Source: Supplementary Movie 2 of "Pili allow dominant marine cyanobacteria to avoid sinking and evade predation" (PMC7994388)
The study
The authors deleted two pilin genes, pilA1 and pilE, in the marine cyanobacterium Synechococcus sp. WH7803, replacing them with a gentamicin cassette. Pili are long thin filaments on the cell surface. They compare mutant and wild-type cells to ask what the pili do in cells that live suspended in water.

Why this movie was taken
It shows suspended cells of the pili mutant; Supplementary Movie 1 is the wild-type counterpart. Cells are unlabelled and seen by dark-field imaging, so bright objects are scattered light, not a fluorescent marker; the pili are not marked. The sample is in a closed square glass capillary (1 mm inside) held vertically, left to stand 30–60 min before recording. Single panel, 1 frame per second, printed clock from 1 to 120 s, scale bar 50 µm. Not stated: which image direction is up in the real setup, and what the bright left edge is.

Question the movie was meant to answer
How, if at all, do suspended cells of the pili mutant move over two minutes?

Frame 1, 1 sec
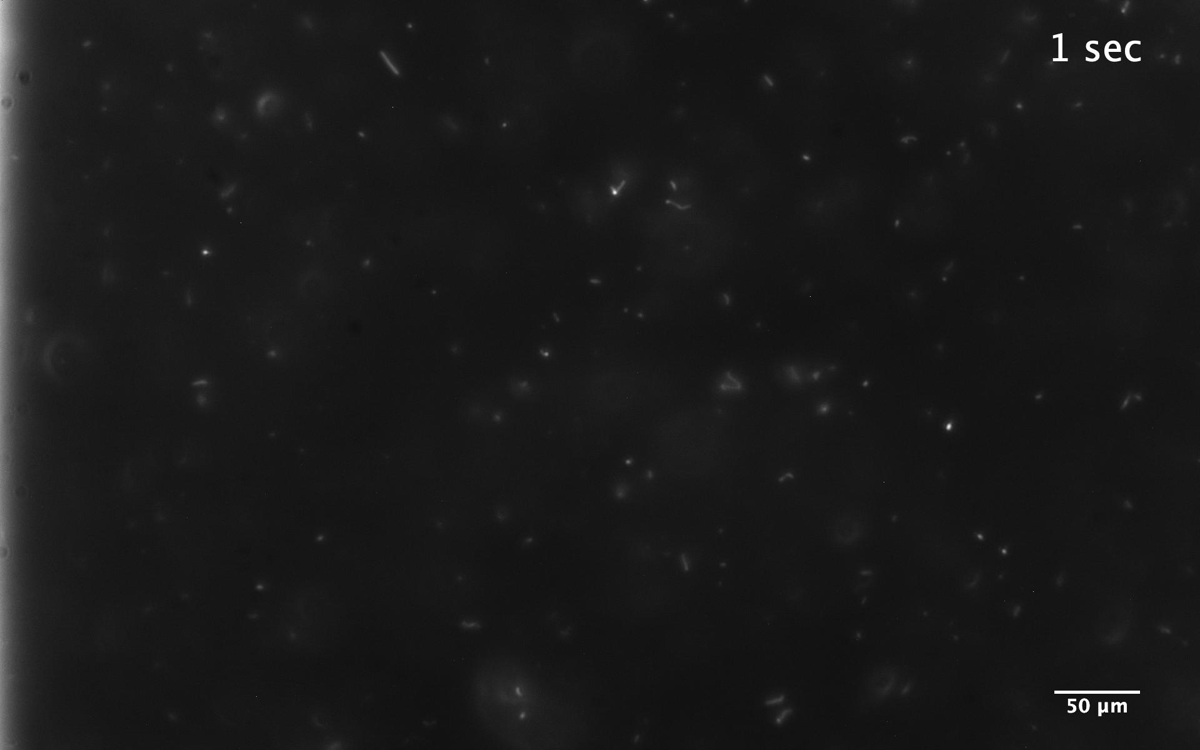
The system is a suspension of Synechococcus sp. WH7803, a photosynthetic picocyanobacterium with cells about a micrometre across, here lacking the pilins PilA1 and PilE. In bacteria generally, type IV pili are pilin polymers that motors extend and retract, often to pull cells over surfaces. Open water offers no surface to pull on, so their value to a planktonic cell is less obvious: they might add drag, link cells or capture material. The experiment asks how cells behave without these pilins.

After standing 30–60 min, the mutant cells are still dispersed through the water, with sharp scatterers in the focal plane and blurred halos from cells at other depths. Many are compact points, probably single or dividing cells. Others are straight or bent rods up to roughly 15 µm long, far longer than one cell, so probably chains that have not separated or elongated cells. No large aggregate dominates.

One frame cannot show movement. Brownian motion would jostle cells in unrelated directions, whereas sinking would carry them the same way, with larger bodies usually faster. A lone micrometre-sized cell should sink only a few micrometres in two minutes, so a fast drift shared by all sizes would also raise convection in the capillary.

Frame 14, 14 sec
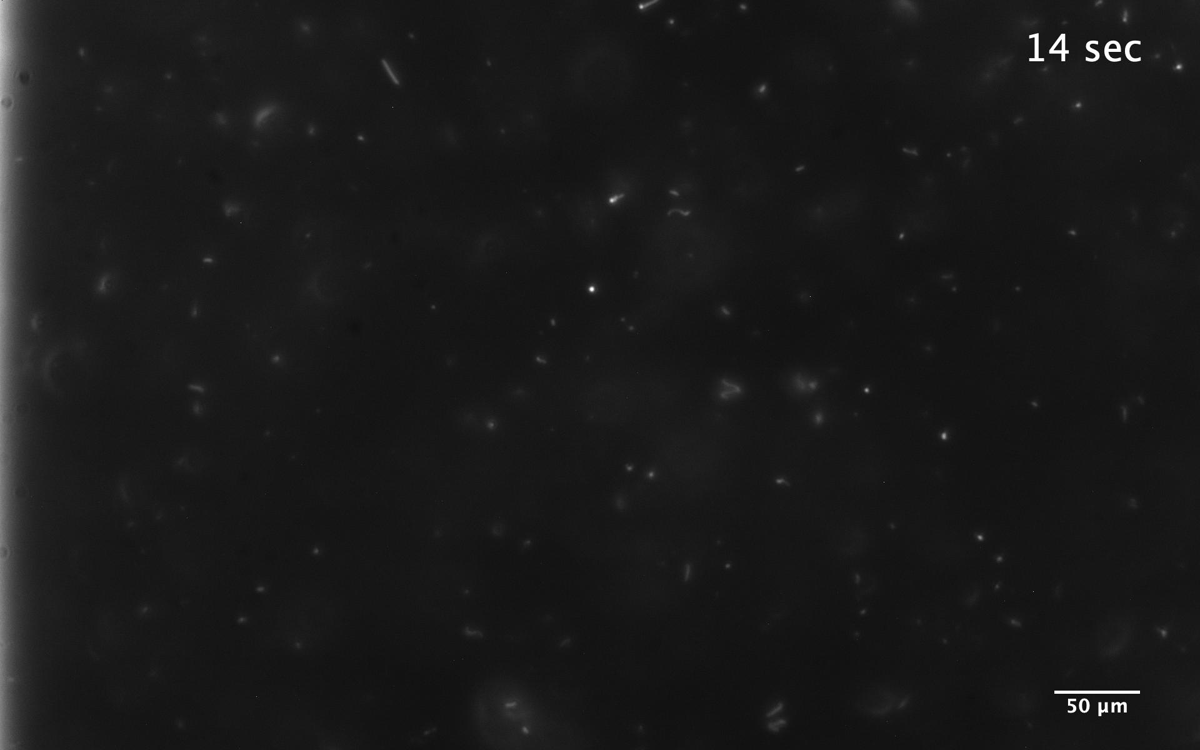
The mutant cells are being carried slowly in one shared direction, away from the top of the frame and roughly parallel to the bright edge. Tracked bodies shift a median of about 4 µm in 13 s, near 0.3 µm/s, with the middle half between 1 and 6 µm; the long rod makes about 5 µm. Neighbours advance by unlike amounts, so a steady shift of camera or stage cannot be the whole explanation. The movement is gradual, without the runs of the swimming marine *Synechococcus* strains, which travel at 5–25 µm/s [PMC3342319].

Brownian motion adds to this drift. Compact cells differ in path, some barely advancing, and short rods tumble: one turns from steep to nearly flat, while another becomes a bright point, probably because it is seen end-on.

The shared direction fits sinking if the image bottom is truly down, but the speed is several times my estimate for a lone micrometre-sized cell. Either many of these scatterers are larger or denser than I assumed, or bulk flow adds to the movement. Only the wild-type movie can show whether losing pilins matters.

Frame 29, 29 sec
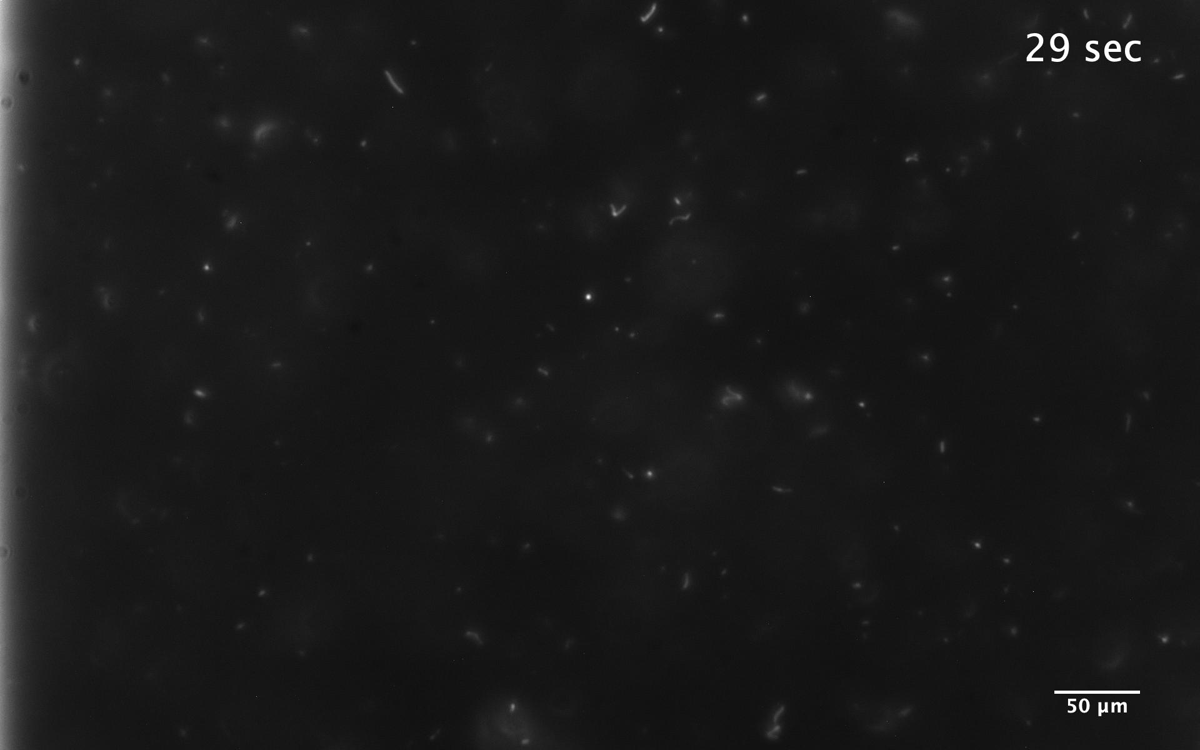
The mutant cells keep moving slowly in the same direction without speeding up or stopping. Tracked bodies advance a median of about 3.4 µm in 15 s, near 0.2 µm/s, and about nine in ten go the same way, with no swimming run.

Size does not sort the speeds cleanly: the long rod near the top advances about 6 µm, the brightest compact point about 5 µm, and another small point about 9 µm. A bright point may still be an elongated body seen end-on, so its apparent size is a poor guide. Diffusion probably explains part of the spread, since one compact point barely advances while its close neighbour moves about 3–4 µm. Such differences between neighbours are not what a uniform flow alone would give, though flow may still contribute.

The elongated bodies also change shape in projection. One that looked like a bright spot with a short tail opens into a V by 27 s, and the long rod near the top now looks gently curved. Rotation out of the plane could produce either view, but a V means that body is bent, perhaps at a junction between unseparated cells. The cells remain dispersed, with no clear joining into larger aggregates.

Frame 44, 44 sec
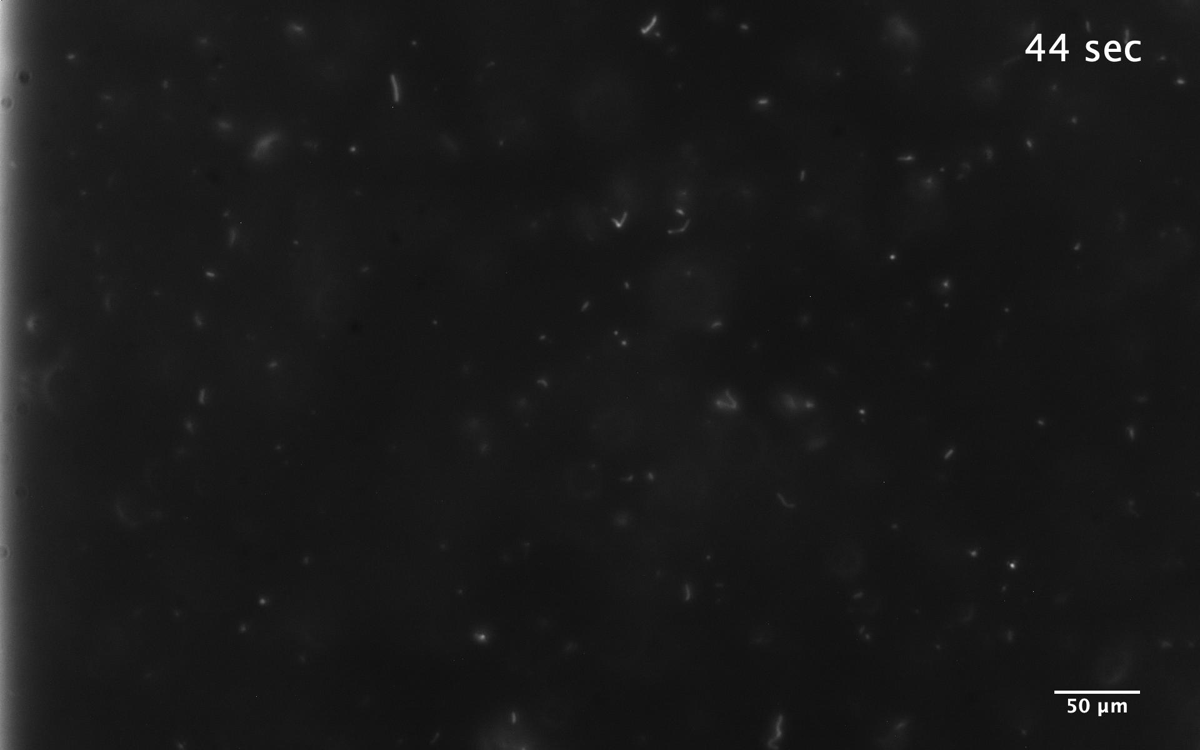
The mutant cells keep moving the same way at about the same pace, and rotation now shows that some apparent single points are elongated bodies. The brightest compact point dims within seconds and by 44 s is a tilted short rod, so it had been seen end-on. Another rod goes from flat through a brilliant point to steep. Unrelated turns in different directions suit rotational Brownian motion better than steering or swimming.

The V, a wavy filament and the curved body near the top each advance about 6 µm, as does the short rod that tumbles just above the wavy filament. The median over all tracked bodies is only about 3 µm, and roughly one in six goes slightly back. Unlike speeds in neighbouring bodies favour sinking that depends on size or density, if the image bottom is down, over a uniform flow. They do not exclude flow as well, since the long rod advances only about 4 µm and some points keep up.

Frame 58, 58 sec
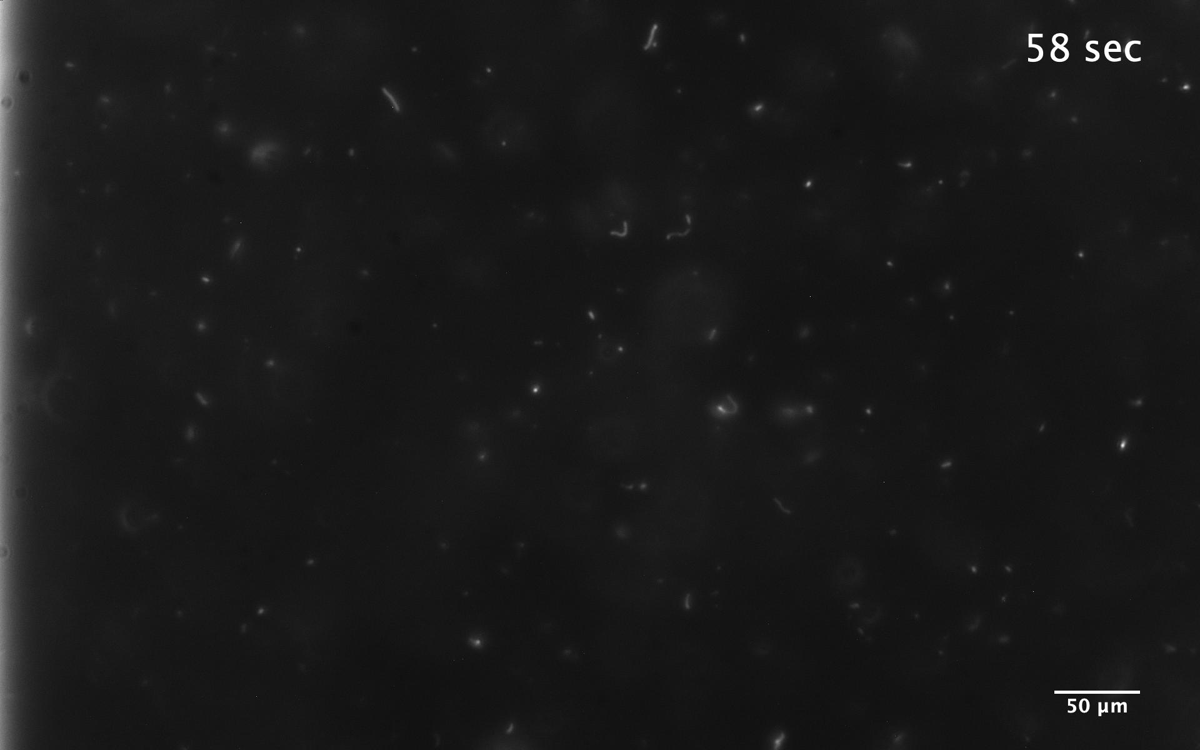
The mutant suspension keeps drifting the same way at a steady pace, with no swimming runs and no joining of cells into larger aggregates. The link with size holds only loosely: the curved body near the top, the long rod and the V advance about 6 µm in 14 s, but the wavy filament only about 3 µm. Most compact points make about 1–5 µm, though at least one gains about 9 µm.

Much of this scatter is expected, because Brownian motion spreads these bodies sideways by about 2.4 µm in the same time. One compact point barely descends while shifting about 4 µm sideways. Size-dependent sinking therefore remains plausible, with some flow not excluded.

Rotation continues: several short rods shrink to brilliant points as they probably turn end-on. The V now looks like a rounded hook, which weakens my idea of a sharp junction and suits a smoothly curved filament or chain turning in depth. The short rod above the wavy filament has come close to the filament's upper end, so the two nearly line up, but the rod tumbles on its own and they look like separate bodies.

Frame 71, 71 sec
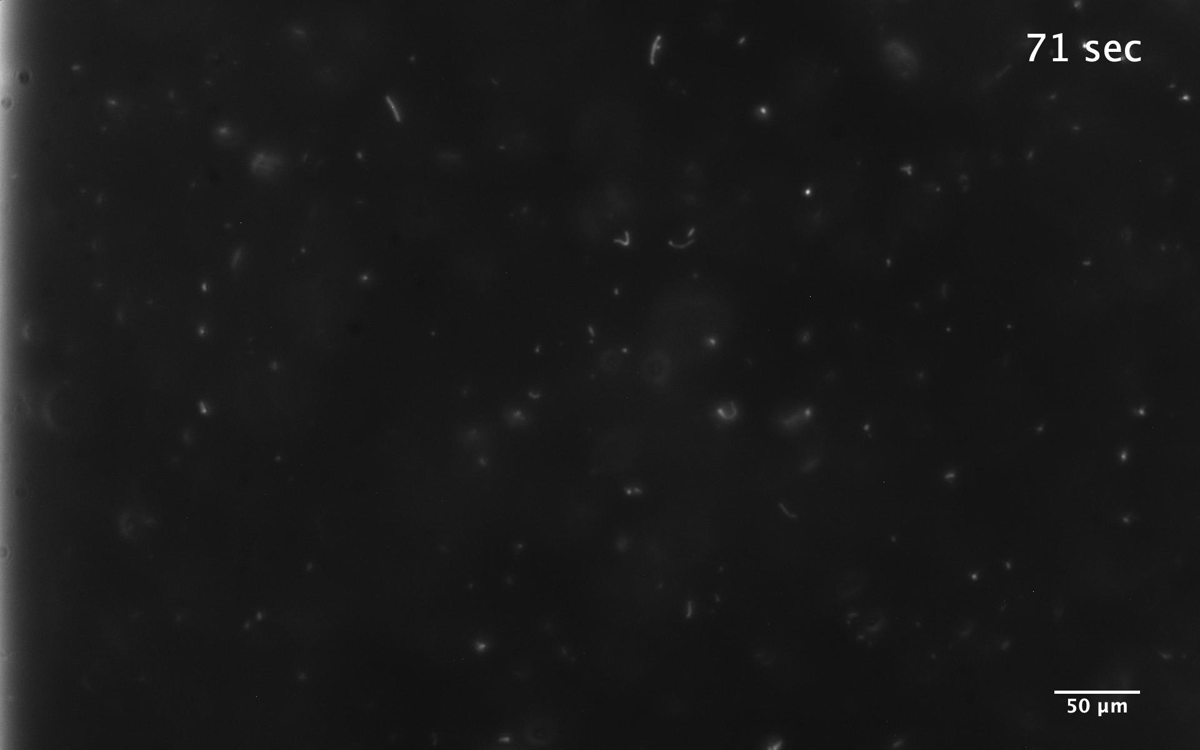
The mutant cells keep drifting slowly, with no swimming runs and no lasting joins. The curved body near the top, the long rod, the V and the wavy filament each advance about 5–7 µm in 13 s, roughly 0.4–0.5 µm/s, against a median of 0.2 µm/s for all tracked bodies. Size still predicts speed poorly: the bright curled body near the centre gains only about 2 µm, while one compact point gains about 10 µm and another slips slightly back.

The clearest contrast is between two neighbours: the curved body near the top slides past a compact point beside it, which advances only about 1 µm meanwhile. A uniform current would have carried both together. Several long bodies shift 1–2 µm away from the bright edge, but the suspension as a whole shows no net sideways movement, so this looks like Brownian scatter.

Rotation keeps altering apparent size: one bright point opens into a short curved rod, while another dims to a flat rod and then brightens, probably end-on. The V again shows a sharp corner, so I dismissed a junction between unseparated cells too soon. The wavy filament turns into a bowl shape, and the short rod beside its upper end stays visibly separate.

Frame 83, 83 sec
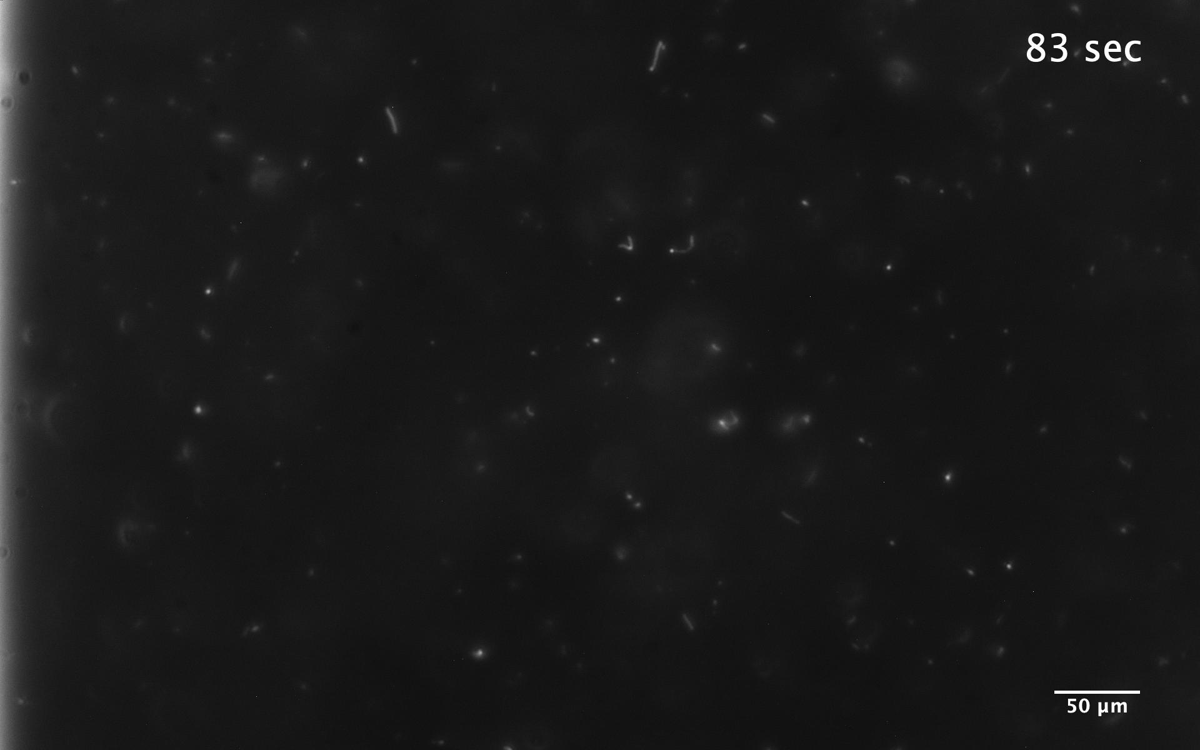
The mutant suspension keeps drifting in the same direction, with no swimming run, but no body has a fixed pace. The curled body near the centre, which lagged before, now advances about 6 µm in 12 s, as does the steep long rod. The curved body near the top, the V and the wavy filament make about 3–4 µm. Compact scatterers range from about 7 µm to slightly backward. Changing orientation may contribute, because a slender body sinks faster end-first than broadside; Brownian scatter and shifting projections probably add to it.

The curved body continues to slide past its compact neighbour, which has hardly advanced and now lies beside the curved body's trailing end. Sideways shifts stay small and inconsistent: the V moves about 2 µm from the bright edge, while the long rod and some compact cells move slightly toward it.

A short rod turns brilliant for several seconds, then dims, probably passing through end-on. The V keeps its corner. The short rod above the wavy filament has come down onto the filament's raised end, so together they look like one hook; whether they touch or only overlap in depth cannot be told.

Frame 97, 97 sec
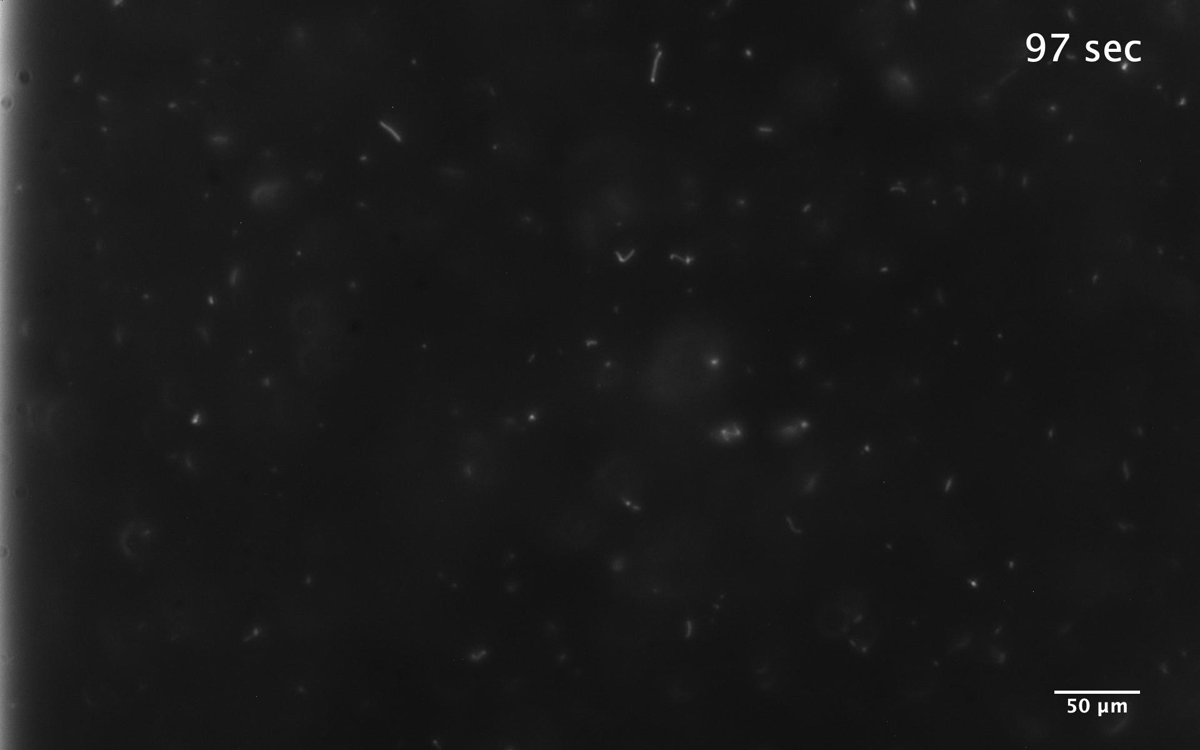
The mutant cells keep moving in the same direction at the same slow pace, with no swimming run. The long bodies now agree better: the curved body near the top, the long rod, the V, the wavy filament and the curled body near the centre each advance about 5–7 µm in 14 s. Compact scatterers range from slightly backward to about 8 µm, as Brownian motion superimposed on drift would produce. The curved body has now left its compact neighbour behind, above its trailing end. This fits sinking if the image bottom is down, with different bodies sinking at different rates; some shared flow remains possible.

The long rod turns from steep to oblique without clearly slowing, and a nearly flat short rod still advances about 7 µm. This weakens my suggestion that orientation sets the pace.

Two bright points dim into rods, one of which has barely advanced, so elongation alone does not predict speed. The V opens but keeps its corner. The short rod gains about 10 µm, twice the wavy filament's advance, and now lies across the filament's end at its own angle. The shorter but brighter body has therefore caught up with the longer one, so length alone does not set the sinking speed.

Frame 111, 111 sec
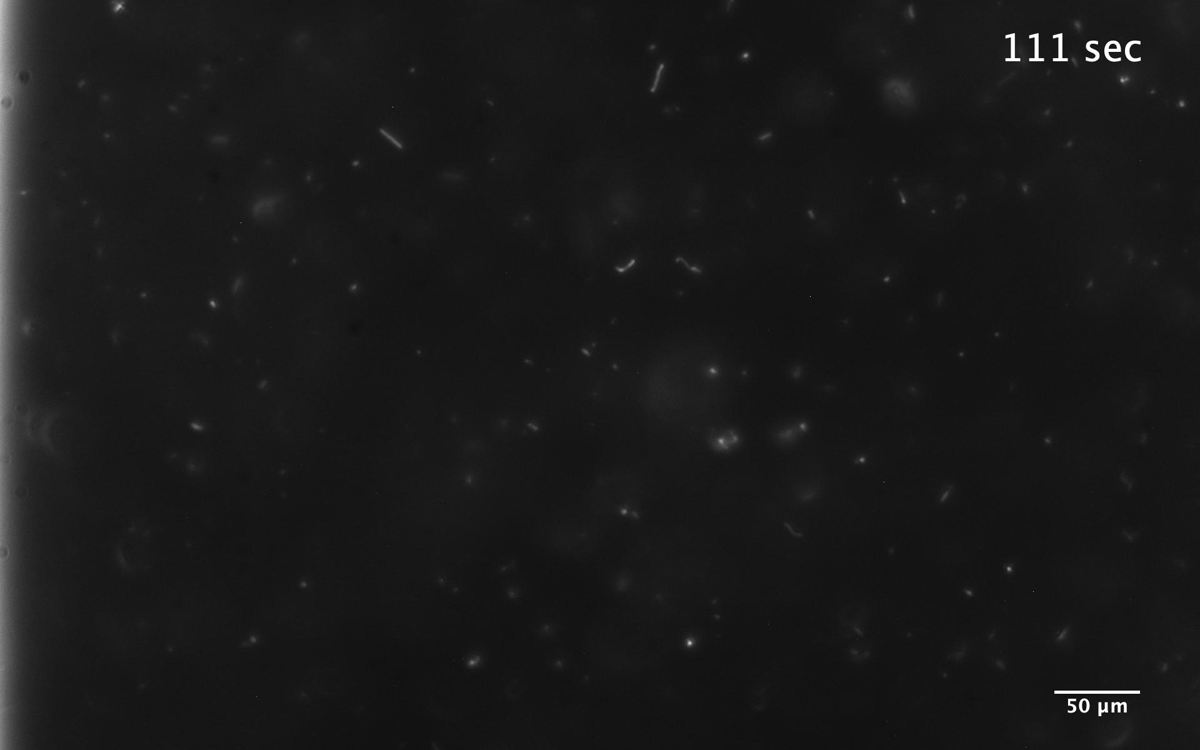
The mutant cells keep drifting in the same direction at about the same pace, with no swimming run or clear aggregation. The curved body near the top leads with about 7 µm in 14 s, while the long rod, the V, the wavy filament and the curled body near the centre each make about 5 µm. A compact point beside the curled body keeps pace with it, but a neighbouring two-part scatterer gains only about 1 µm, so uniform flow alone cannot explain the drift. Sinking with Brownian scatter remains plausible if the image bottom is down. At 0.25–0.4 µm/s, sinking would amount to only about 2–3.5 cm a day, small beside typical ocean mixing.

A steep short rod turns into a brilliant point, probably end-on, after advancing about 8 µm. The V flattens into a shallow curve, so the corner I stressed may partly be projection. The wavy filament lengthens into an S, and the short rod still lies over its lower end while changing angle. They have stayed together for some time, so a loose contact is possible, but overlap in depth is not excluded.

